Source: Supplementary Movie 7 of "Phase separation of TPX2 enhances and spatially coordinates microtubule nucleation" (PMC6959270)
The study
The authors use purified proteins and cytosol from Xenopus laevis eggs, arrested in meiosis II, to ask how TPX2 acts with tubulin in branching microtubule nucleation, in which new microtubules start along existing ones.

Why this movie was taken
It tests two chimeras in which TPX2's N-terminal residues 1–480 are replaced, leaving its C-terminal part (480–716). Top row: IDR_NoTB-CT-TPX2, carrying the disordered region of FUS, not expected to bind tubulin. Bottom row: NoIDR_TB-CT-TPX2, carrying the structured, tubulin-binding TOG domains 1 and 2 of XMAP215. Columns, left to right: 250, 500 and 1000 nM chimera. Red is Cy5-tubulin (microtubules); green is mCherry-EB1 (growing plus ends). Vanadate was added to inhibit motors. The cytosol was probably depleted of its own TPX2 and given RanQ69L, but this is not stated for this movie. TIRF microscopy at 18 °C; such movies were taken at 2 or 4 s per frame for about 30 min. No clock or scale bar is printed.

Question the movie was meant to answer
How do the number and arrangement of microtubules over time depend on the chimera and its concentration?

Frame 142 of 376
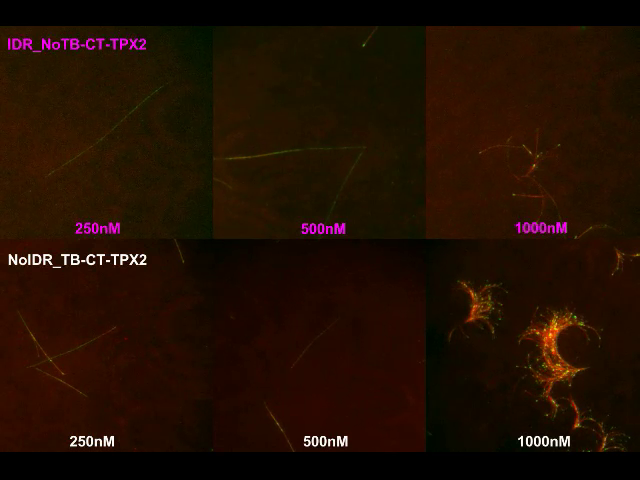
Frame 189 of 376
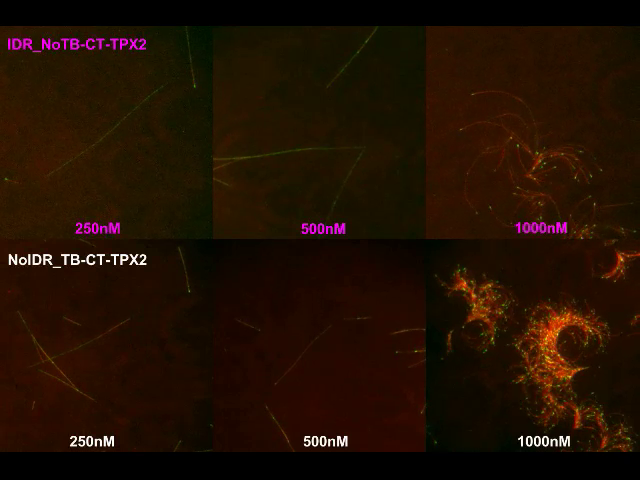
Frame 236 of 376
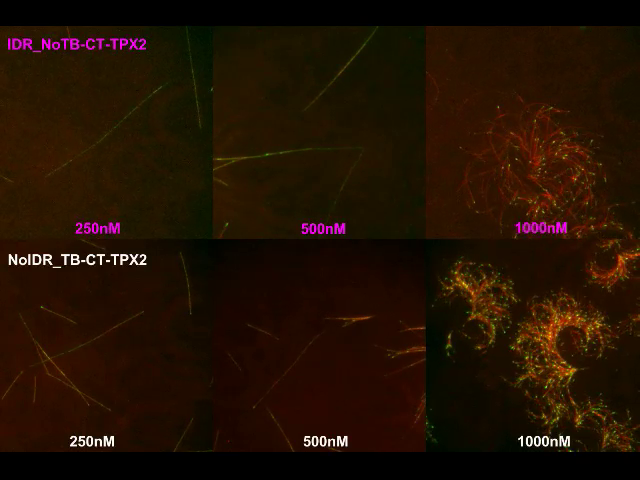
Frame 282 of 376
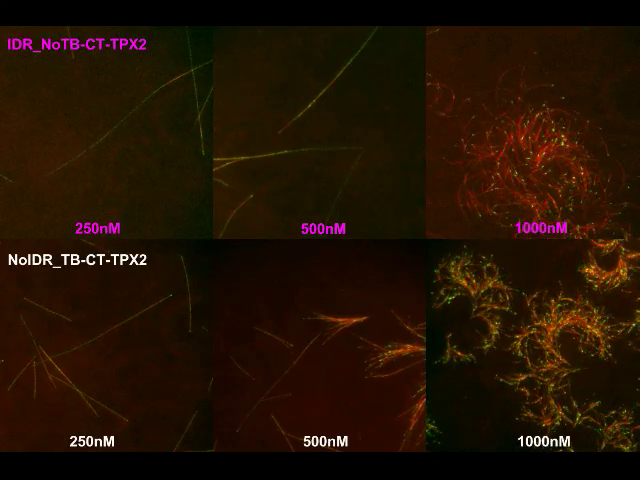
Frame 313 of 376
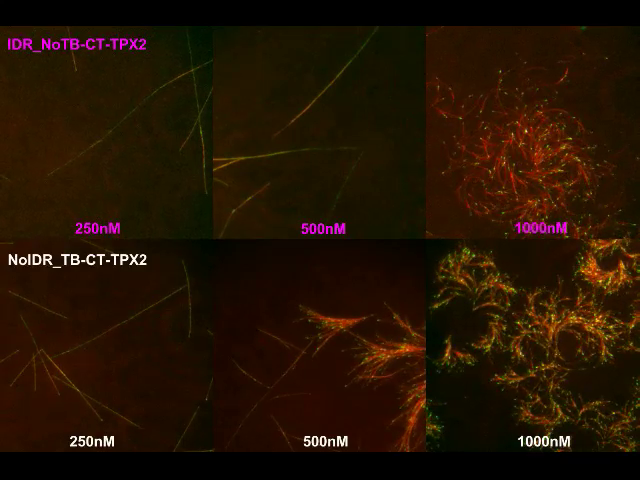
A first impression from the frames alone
An arm of one fan seems to lose its connecting lattice, and the stranded far piece later becomes a fan of its own. Seen: in frames 108-142 the second cluster has a long curved arm ending in EB1 signal. By frames 151-161 the stretch joining it to the cluster is no longer visible, and a short EB1-rich rod remains where the arm's far end was. The rod stays small through about frame 225, then splays from about frames 258-279 and is a compact fan by frame 301. Known: severing or minus-end loss can release plus-end segments, and any lattice can act as a mother. Inference: released segments could carry branching to new places, so a network might spread by shedding founders as well as by growing outward. The notes treat this cluster as simply isolated and do not trace its origin. The long wait beside an already explosive fan also shows that founders at the same dose fire at very different times.

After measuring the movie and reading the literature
Fan arm branches first, then its link fades
In the one arm followed from start to finish, a microtubule that grew out of the old end of a branching cluster began making its own branches while still visibly joined, the joining stretch then faded gradually from view without a visible cut, and the outer piece kept growing into a small fan.

What cannot be tested comes first: the movie has no depth information and no severing-enzyme depletion, so it cannot say whether the link broke, dissolved or rose out of view. One arm was followed frame by frame, so the account below is 1 of 1.

The second fan in the 1000 nM TOG-chimera panel began as one curved mother microtubule. At frame 61 an EB1 spot appeared at its non-growing end, was lost for three frames, and from frame 68 extended away as a thin arm touching the mother. The later small cluster was most likely founded by this fan. Other nodes in the panel did start apart and join later.

The arm branched before it looked detached: EB1 comets start partway along it at frame 118 and again near 145-150. Its tubulin signal rose about fourfold between frames 120 and 190, at roughly half the parent fan's pace, paused near 210-240, then rose again. The idea of a small rod waiting a long time is not supported.

The link did fade. Inner-stretch contrast fell from 12-17 at frames 70-80 to 6-9 at 94-104 and near background by about 157. A neck at the minus-end vertex was dim from the start, and the rejoined look at 122-142 came partly from a second microtubule whose own inner end also faded. No cut or fast-shrinking end is visible. Against a clean story: EB1 signal rose locally at 105-116, profile width did not rise steadily, and a small excess over null persists beside the rod. I put lift out of the TIRF field at about 45%, loss of old lattice at 38% and severing at 8%.

Repeats are thin. Fan 1's lower link dimmed but stayed visible at 134-161 while both ends branched, a counter-case. In Movie 6 (CT-TPX2, 1000 nM) one arch with two legs seems to lose its apex: red 48.9 at frame 280, 24.1 at 310, but 36.1 at 304. The left leg rises from 66 to 103 by 298; the right first falls, 64 at 262 to 30-38 at 286-304, then reaches 76 at 328. The region is crowded, so this is a candidate. Movies 5, 8 and 9 were not searched to that depth.

The source figures for this experiment plot whole-field counts and rates. Branching on aged lattice is established, and release of branches by severing is known in plants. What is left is one example of an outer piece amplifying after its link is no longer visible, with cause unknown.

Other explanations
Loss of lattice from the older (minus-end) side, about 38%. For: the neck is at the minus-end vertex; the visible inner end moves to s23-24 by f123-147; the parent fan's own base retreats later (s~12 to ~3, f172-245); one similar apex loss in Movie 6. Against: no sharp receding edge, and the rod end then sits at about s23-27 for about 100 frames, although branch minus ends at s~23 could hold it.

Point severing, about 8%. For: egg cytosol may contain severing enzymes (inference). Against: no sharp gap, step or rapid shrinkage. The movie's sampling and resolution could hide a cut in an already dim stretch.

Separate landing or nucleation, under 5%. Against: birth frames. The three frames without a spot (f65-67) leave a little room. It does occur nearby: lower-right nodes start apart at about f50-64.

Bleaching, compression or scaling alone, under 5%. Fan 1's tail brightens over the same frames (28.5 to 34.9), but that tail may be gaining microtubules, so it is a weak control. Compression could hide a very dim link.

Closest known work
Nearest opened: PMC6519983, Thawani 2019. Xenopus branched networks with vanadate; branches start mainly on older lattice near the minus end and not near the plus end. Same: a delay, then branching on aged lattice (first comets at s~23 and ~30 with the tip at ~38). Differs: the passages returned do not describe loss of the joining lattice.

PMC8211667 (opened): in Arabidopsis, katanin cuts daughters from mothers at branch sites, and severing promotes array amplification. Same: released branches persist. Differs: a defined cut; none is seen here.

PMC10881172 (opened): Xenopus RanGTP feathers and asters; cites plant severing; studies dynein transport, which vanadate inhibits.

Search abstracts only: PMC10940162, release from gamma-TuRC in vitro; PMC5814149, autocatalytic nucleation.

Left as new: a single worked example in which an outer branched piece goes on amplifying after its link is no longer visible. The cause is open.

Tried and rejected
Severing: no point gap or receding front seen. Separate landing: birth frames. Drift: 0.65 px or less. Quiet dormant rod: comets and integrated signal. Profile broadening as evidence of lift: dropped, since the width is not monotonic and is contaminated. Persistence of the link: not shown; faint green traces near the vertex at f173-240 come partly from later comets and the second arm. Rod-end estimates before f115 are too noisy for a rate. A counter-case in the same panel: the link below fan 1 dimmed but was still visible at f134-161 while both its ends branched, so dimming does not always end in loss.

